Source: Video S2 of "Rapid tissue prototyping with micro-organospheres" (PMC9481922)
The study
The authors use emulsion microfluidics to make micro-organospheres (MOSs), small droplets of basement membrane extract (BME) containing cells that grow into miniature 3D tissues, and compare them with conventional "bulk" organoids grown in BME domes.

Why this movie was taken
It is part of the comparison of human endometrial organoids in the two formats after hormone treatment. Cultures were primed with estrogen for 2 days, then given progesterone for 7 days; the methods list 10 nM 17-β estradiol, 1 μM cAMP and 200 ng/mL progesterone (label: E2+Prg+cAMP). Left panel: bulk organoid. Right panel: MOS. The images are greyscale, apparently transmitted light, with no fluorescent marker mentioned. Black circles were added by the authors to mark cells of interest. Each panel has a scale bar, but its value is not clearly legible and is not given in the text. No clock is shown, and the frame interval and real duration are not stated.

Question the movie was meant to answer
What do cells in hormone-treated endometrial organoids do over time, especially within the circles, and how do the bulk and MOS cultures compare?

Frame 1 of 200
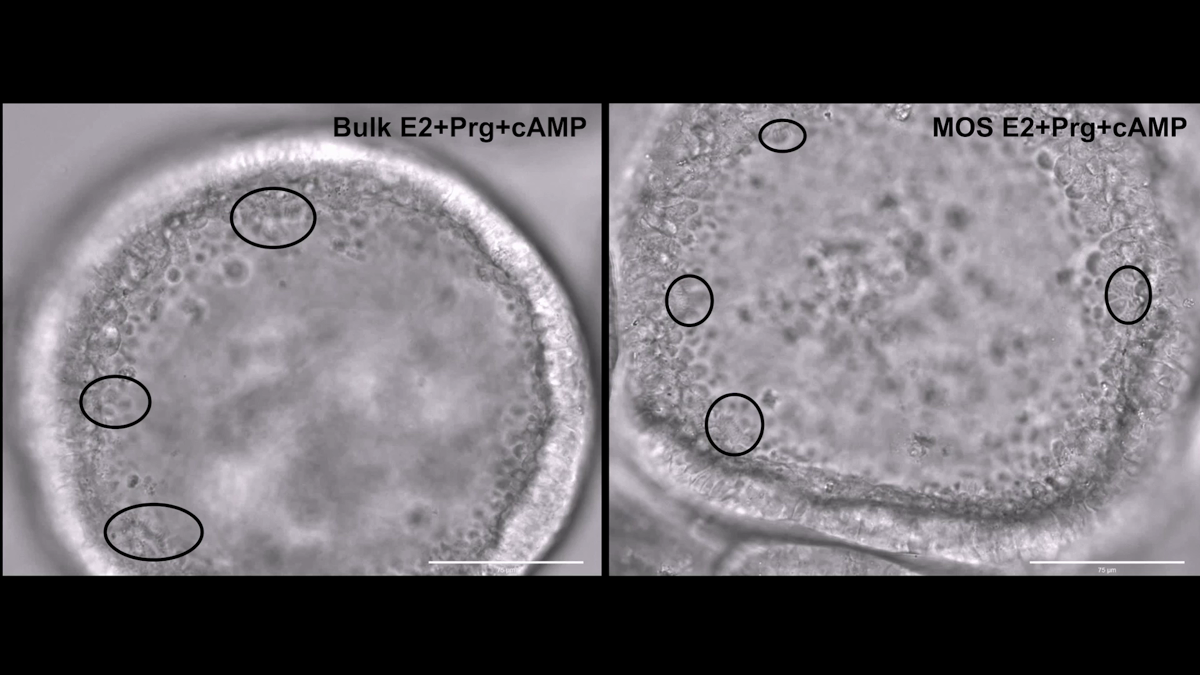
Each panel holds a human endometrial organoid, a hollow cyst whose wall is a polarised epithelium. In such organoids the basal side faces the surrounding matrix and the apical side faces the lumen, as in a uterine gland. Estradiol acts through its receptor to drive growth, induce progesterone receptor and favour ciliated cells. Progesterone with cAMP then pushes the epithelium toward a secretory-phase state, in which secretory cells release mucus and glycoproteins while ciliated cells move the luminal fluid. The experiment asks whether cells in MOSs acquire the same behaviour as those in bulk culture.

Both organoids already have a differentiated architecture. The bulk cyst is rounded, with a wall of tall cells whose lateral borders appear as radial striations; the MOS tissue has similar striations but a flatter side where it abuts neighbouring material. Rounded profiles line both luminal margins, probably bulging apical surfaces or secretory blebs, though some could be cells seen end-on. The lumens hold cloudy or granular material, consistent with secretion or shed debris.

The circles sit at the epithelium–lumen border, and one in the MOS encloses fine linear texture. The authors may be marking ciliated cells, but a single frame cannot show beating, so motion must test this.

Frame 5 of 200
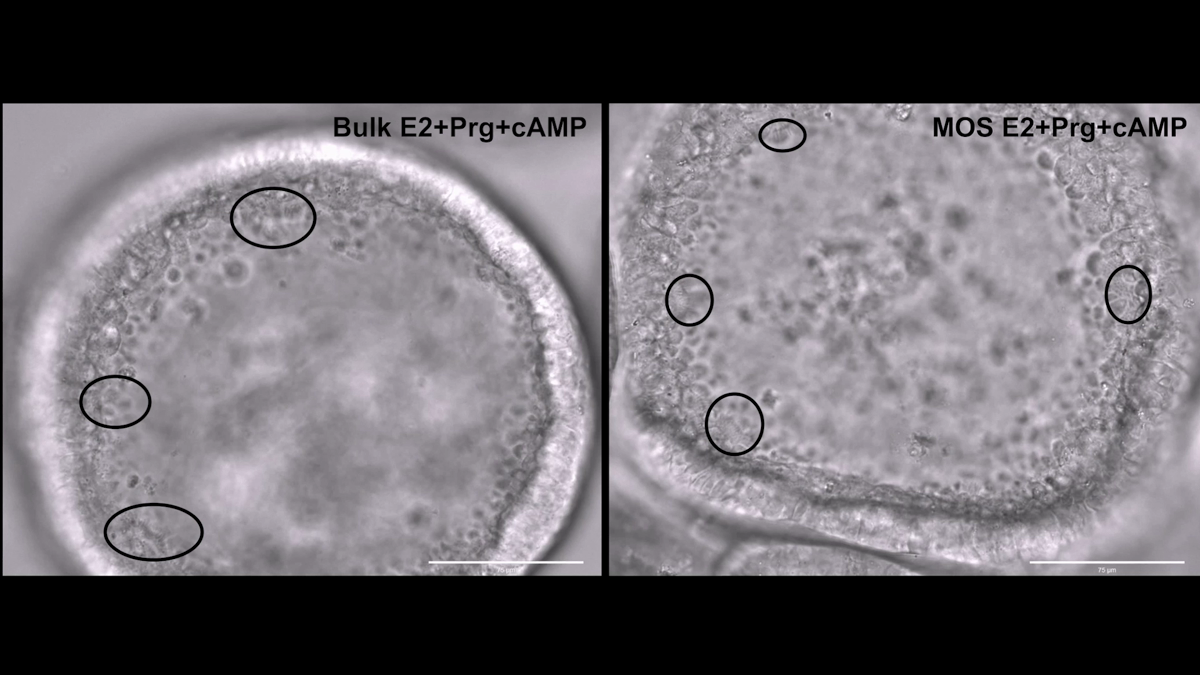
Neither epithelium visibly reorganises over these few frames. Cell borders, rounded apical profiles and the overall cyst shape stay put in both cultures, so any growth, secretion or shedding is too slow to show here. The material in the lumens also holds its position, giving no sign of bulk fluid flow. That does not rule out ciliary beating: in a closed lumen, thick secretion or scattered, uncoordinated ciliated cells could leave the contents nearly still.

Two circled sites in the MOS, on the side nearest the bulk panel, look like ciliated cells, because fine, hair-like lines are resolved at or near the apical border, but these lines change no more than unmarked wall. The first local change is instead in the MOS circle farthest from the bulk culture. There, short dark lines beside a rounded cell alter their layout while the paler, branching cell borders next to them stay fixed.

Images in this file repeat in blocks of about four frames, so this is a single new view. Motile cilia could produce the change, but a repeated back-and-forth sweep confined to such lines would be the evidence needed.

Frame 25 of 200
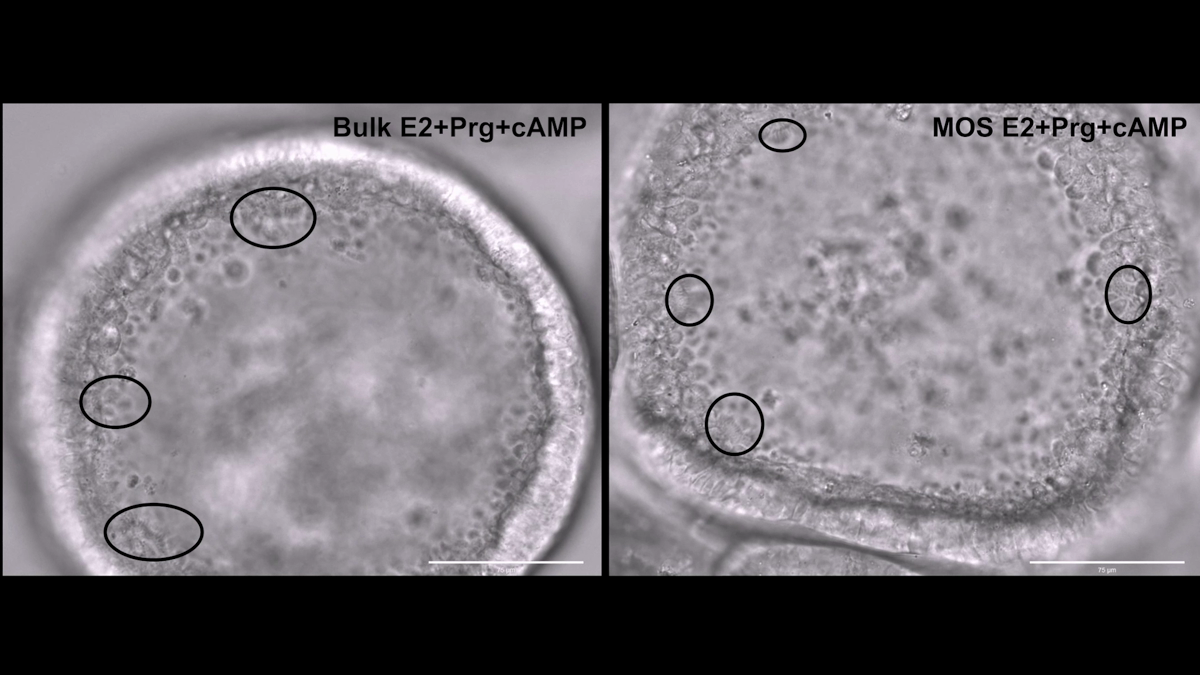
Cilia are now moving in both cultures. In the bulk circle closest to the MOS, a comb-like fringe of fine lines on one apical surface changes outline, returns, changes again and returns: its layout at frame 9 recurs at frame 21, while frames 5, 13 and 25 resemble one another. Neighbouring apices do not move, so this anchored back-and-forth change is best explained by a tuft of motile cilia, not by drift, growth or secretion.

The strongest motion in the MOS is in the circle farthest from the bulk culture, where short dark lines beside a rounded cell take up a different layout in each new view. The paler strands that branch away from this tuft never move and are probably cell borders.

Both epithelia otherwise hold their architecture. Cells keep their neighbours, apical bulges neither grow nor detach, and luminal bodies stay in place, so the beating drives no visible net transport. Human motile cilia typically beat several times per second or more, so successive views may catch different strokes, and the unknown interval prevents a rate from being given.

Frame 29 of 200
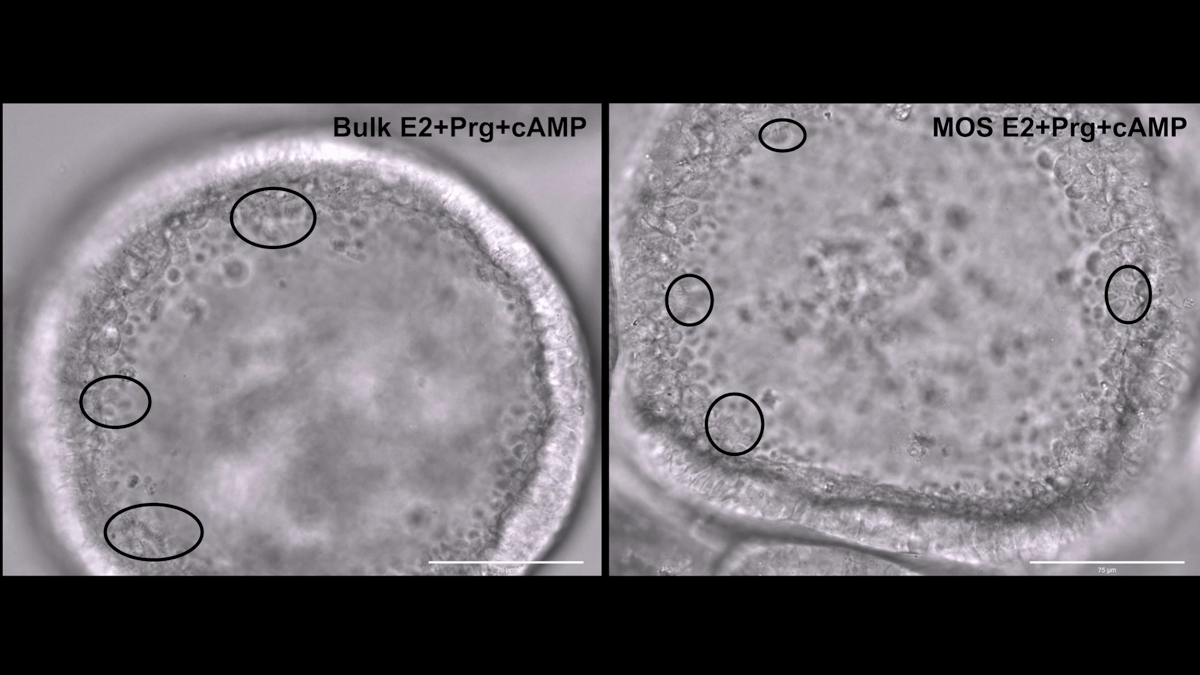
The ciliary tuft in the MOS circle farthest from the bulk culture changes posture again. Its short lines beside the rounded cell shift into a kinked layout, about twice the change seen anywhere typical of the unmarked wall, so this is local movement and not a general gain in sharpness.

The paler, branching strands in the same circle keep their layout throughout. They join into polygonal outlines, which fits borders between cells better than cilia, so the circle encloses both moving cilia and a fixed epithelial mosaic.

Just luminal to this circle, some small profiles also have polygonal outlines and touch their neighbours, as packed epithelial cells seen end-on would. At least some of the "blebs" along the MOS margin are therefore probably cell apices on the curving wall, not secretory protrusions. The bulk fringe that moved earlier changes little in this single new view, and neither epithelium remodels.

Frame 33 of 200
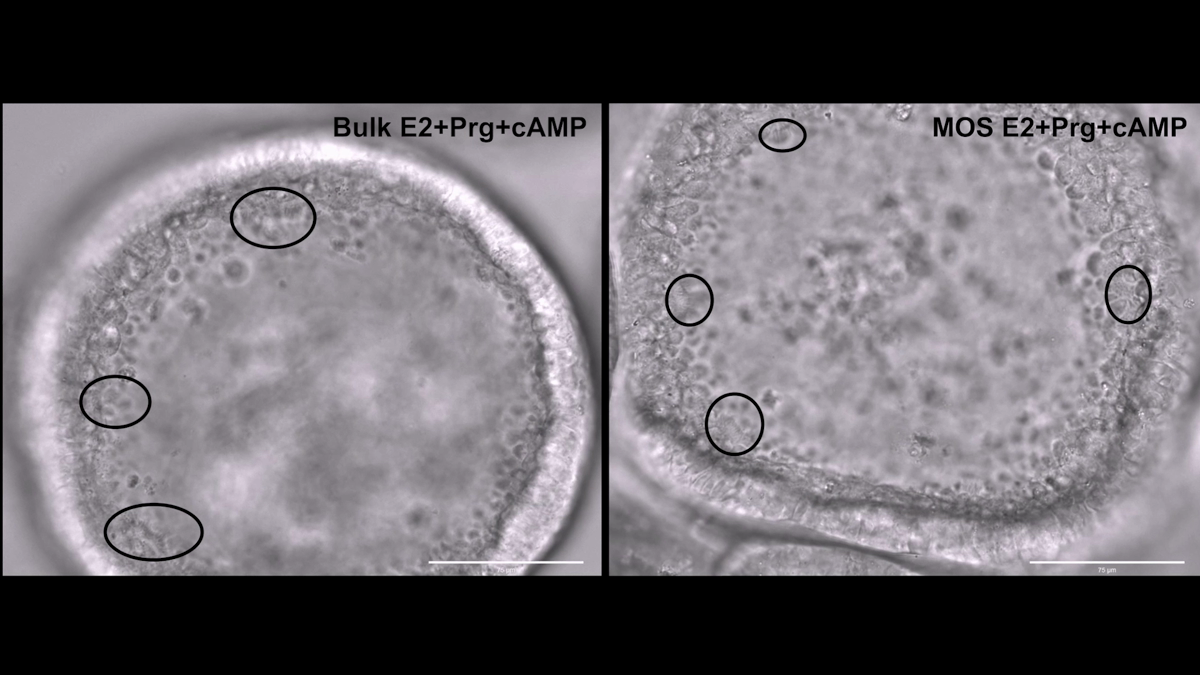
The MOS cilia in the circle farthest from the bulk culture swing back. Their kinked layout of four frames ago is lost and the tuft now looks more like its appearance at frame 25, which is the out-and-return expected of beating. The polygonal borders beside it, and the packed apices next to the circle, keep the same neighbours. The bulk circles change only slightly in this view.

A second ciliary shape lies outside the circles. On the MOS wall along its flattened side, a small tuft of short, roughly parallel lines rises from the apical border into the lumen, as cilia seen in profile would. Its position suits cilia better than lateral cell borders, which should lie within the wall, although apical folds remain possible. It shows no stroke across this one step. Nearby luminal bodies are not displaced, so there is still no evidence of cilia-driven flow.

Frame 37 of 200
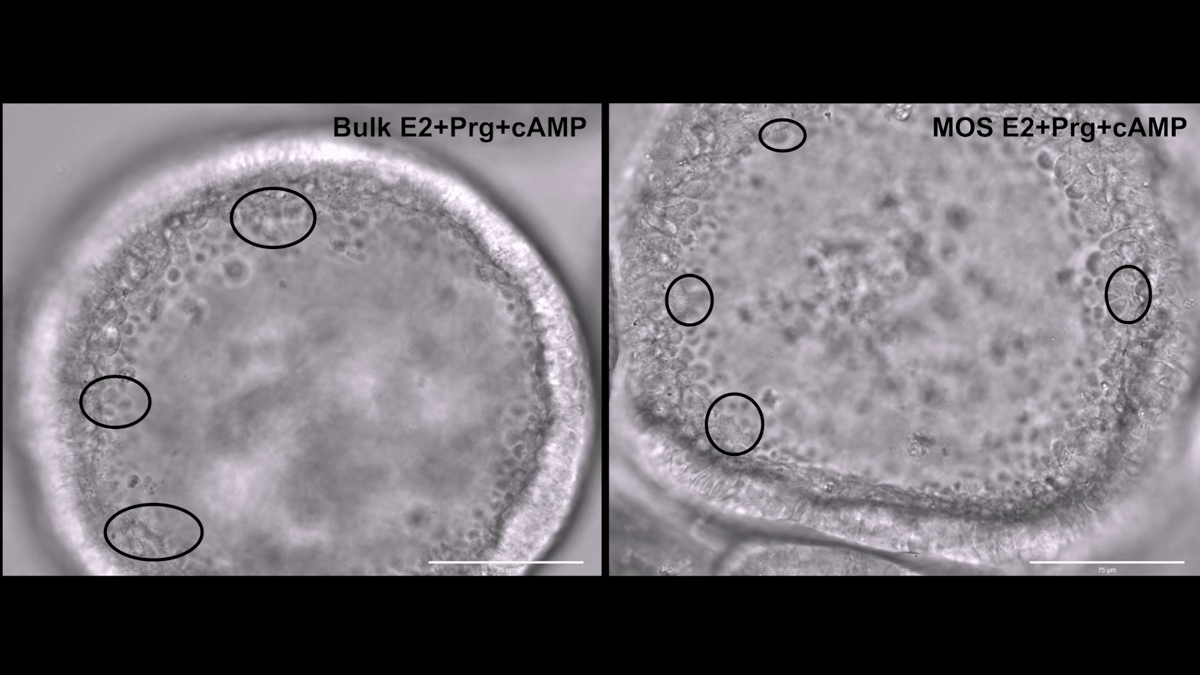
The MOS cilia in the circle farthest from the bulk culture reverse once more, and their layout now resembles frame 29 more than frame 33. Alternating postures at one anchored apical site strengthen the case for beating, while the cell borders around the tuft do not move. The bulk circles change little in this single step. Epithelial cells elsewhere keep their borders and neighbours, and luminal bodies stay put, so neither secretion nor cilia-driven transport is evident.

The tuft on the flattened MOS wall keeps its position and roughly parallel lines. That fits cilia anchored to one cell, although its movement in this step does not exceed that of the surrounding wall.

Where the MOS wall curves between this tuft and the circle farthest from the bulk culture, one patch of epithelium is finely stippled. The dots could be cilia or their basal bodies seen end-on, or secretory granules beneath the apical membrane. They stay still, which favours structures below the surface over exposed beating cilia.

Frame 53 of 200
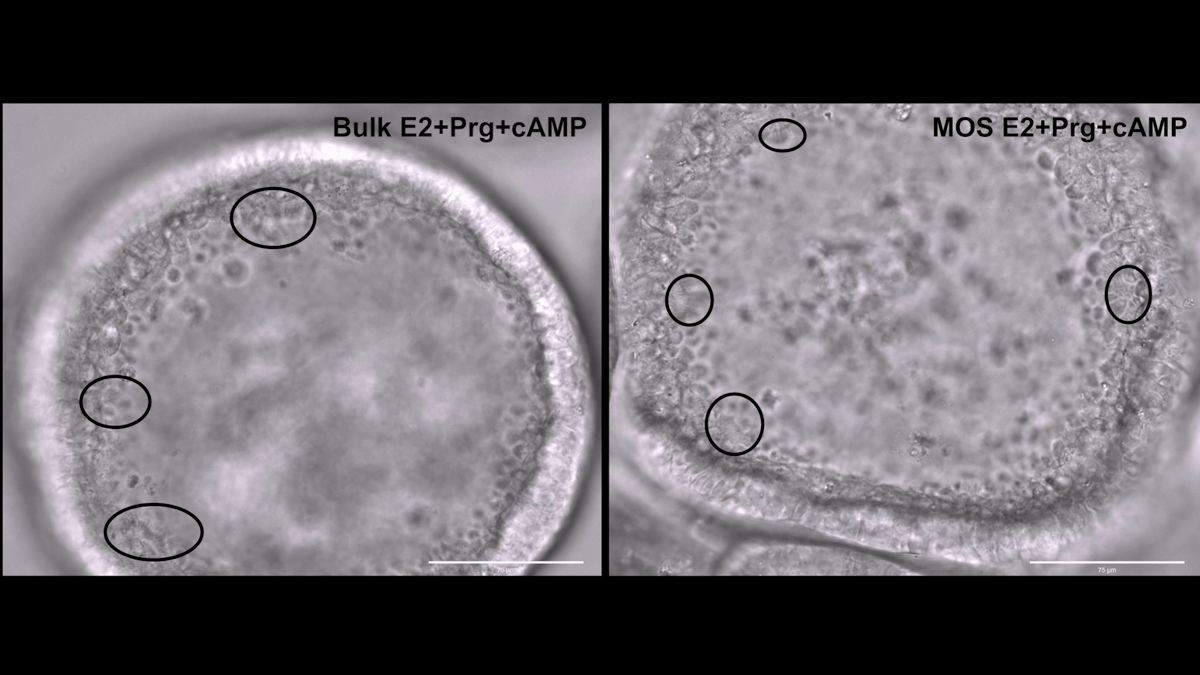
Cilia keep beating in both cultures while the epithelium around them stays still. The MOS tuft farthest from the bulk culture changes layout at every new view. In the bulk, the fringe in the circle closest to the MOS and a smaller lined patch in the circle farthest from it both change more than unmarked bulk wall, so ciliary activity is not confined to the MOS or to one bulk cell.

The tuft on the flattened MOS wall now moves too: its roughly parallel lines shift between views above a fixed base. By the 75 µm scale bar it is roughly 5–8 µm tall, within the usual range for human motile cilia and taller than typical microvilli. Size, profile and movement together identify it as cilia more securely than shape alone, even though the authors did not circle it.

Cells keep their neighbours, apical bulges stay attached, and the bodies in both lumens hold their positions. These cilia are not moving the luminal contents visibly, perhaps because the secretion is viscous or the ciliated cells are sparse.

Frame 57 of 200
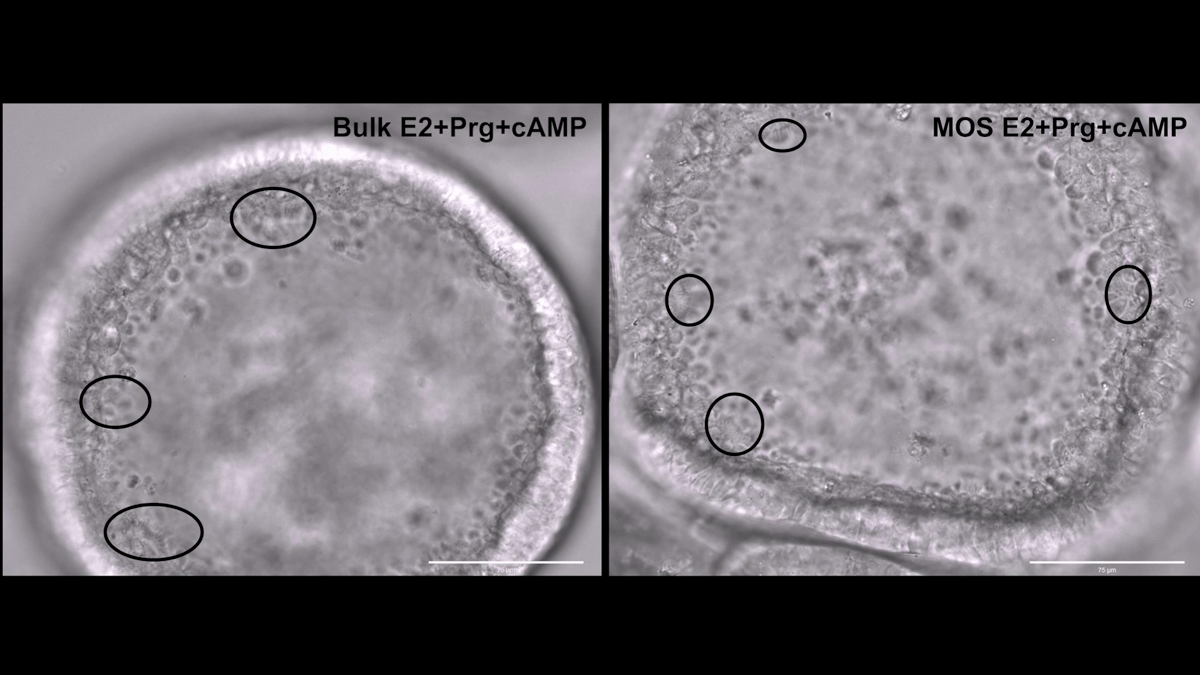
The bulk epithelium shows its clearest ciliary movement so far. In the circle closest to the MOS, the fringe changes outline sharply between two successive views, about three times the change in unmarked bulk wall, and a second comb-like fringe in the same circle shifts as well. The circle therefore probably holds at least two patches of motile cilia. In the MOS, the tuft farthest from the bulk culture also changes layout again.

Two other MOS circles, on the side nearest the bulk culture, hold ciliated cells by shape. In one, a fringe of fine, nearly parallel lines fans from a cell apex into the lumen, as cilia rooted in one apical surface would. In the other, nearer the corner of the flattened wall, fine lines form a small striated patch. Neither changes more than unmarked MOS wall in this step, so their cilia may be still, slightly out of focus, or caught at similar stroke phases.

Elsewhere both epithelia are unchanged, with no visible flow or secretory release.

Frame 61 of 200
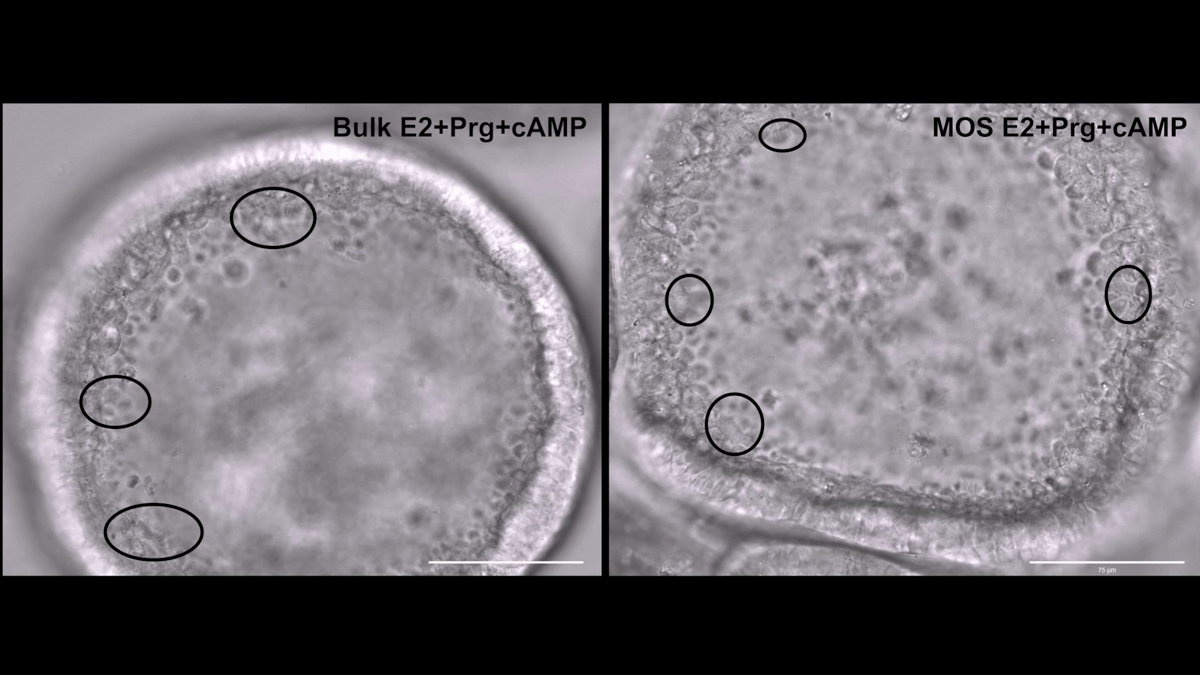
The bulk cilia complete a return. The fringe in the circle closest to the MOS moves back toward its appearance at frame 53 after the sharp change at frame 57, while the rounded apices beside it hold still. The second fringe in this circle shifts again, and a dense fringe lining the apical surface in the largest bulk circle begins to change slightly. In the MOS, the tuft farthest from the bulk culture continues to change layout.

In the MOS circle nearest the corner of the flattened wall, fine, curved lines form a small striated patch, probably cilia on one apical surface. Their spacing and contrast vary no more than unmarked wall, so this site cannot be counted as beating.

Where cilia do beat, their effect is very local: neither the luminal clump near that corner nor the granular cluster along the flattened wall is carried along, perhaps because the secretion is viscous or few cells are active.

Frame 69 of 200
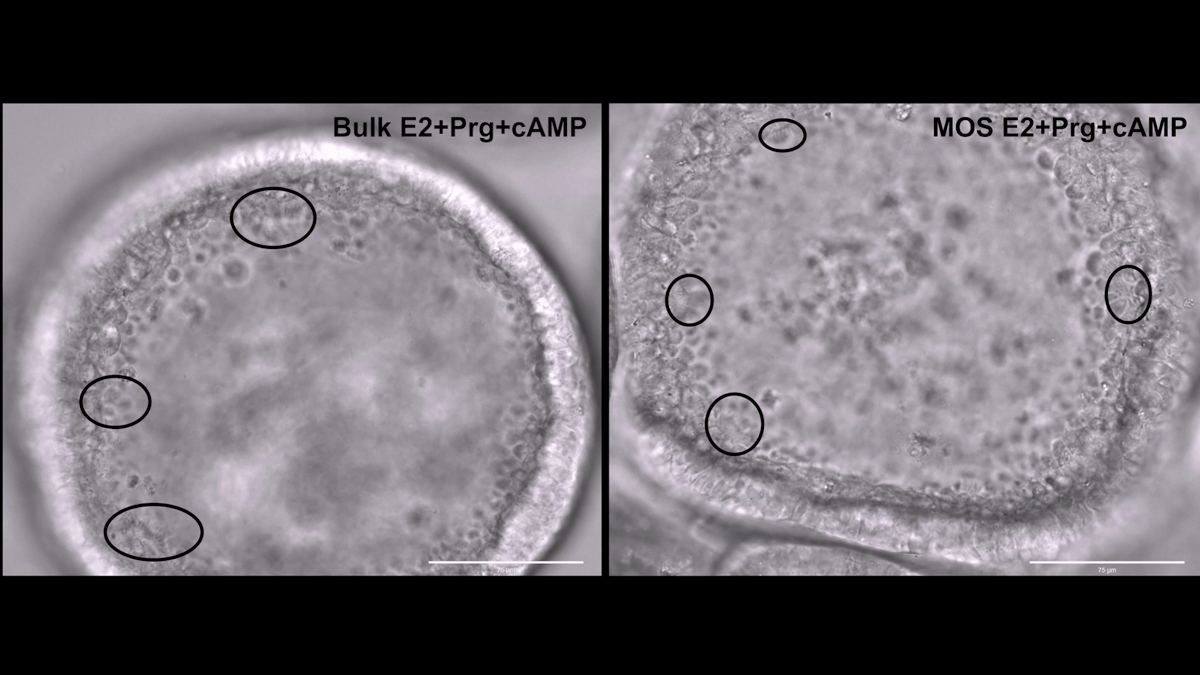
Cilia stay active in both formats. Across these two new views the MOS tuft farthest from the bulk culture and the uncircled tuft on the flattened wall change posture, as does the lined patch in the bulk circle farthest from the MOS. In the MOS circle nearest the corner of the flattened wall, the fine lines change only marginally more than unmarked tissue, so beating there remains merely possible. Cells keep their neighbours and apical bulges stay attached.

The luminal contents offer a second clue. The granular cluster near the flattened MOS wall is in sharp focus, yet its small vesicle and surrounding grains keep both their place and their arrangement to within about 0.1–0.2 µm, hardly more than the wall itself. Loose micrometre-sized grains in watery fluid would normally jitter within seconds, so these are probably stuck together or held in mucus-like secretion, unless the interval is very short. Such secretion could let cilia beat beneath it without producing visible flow.

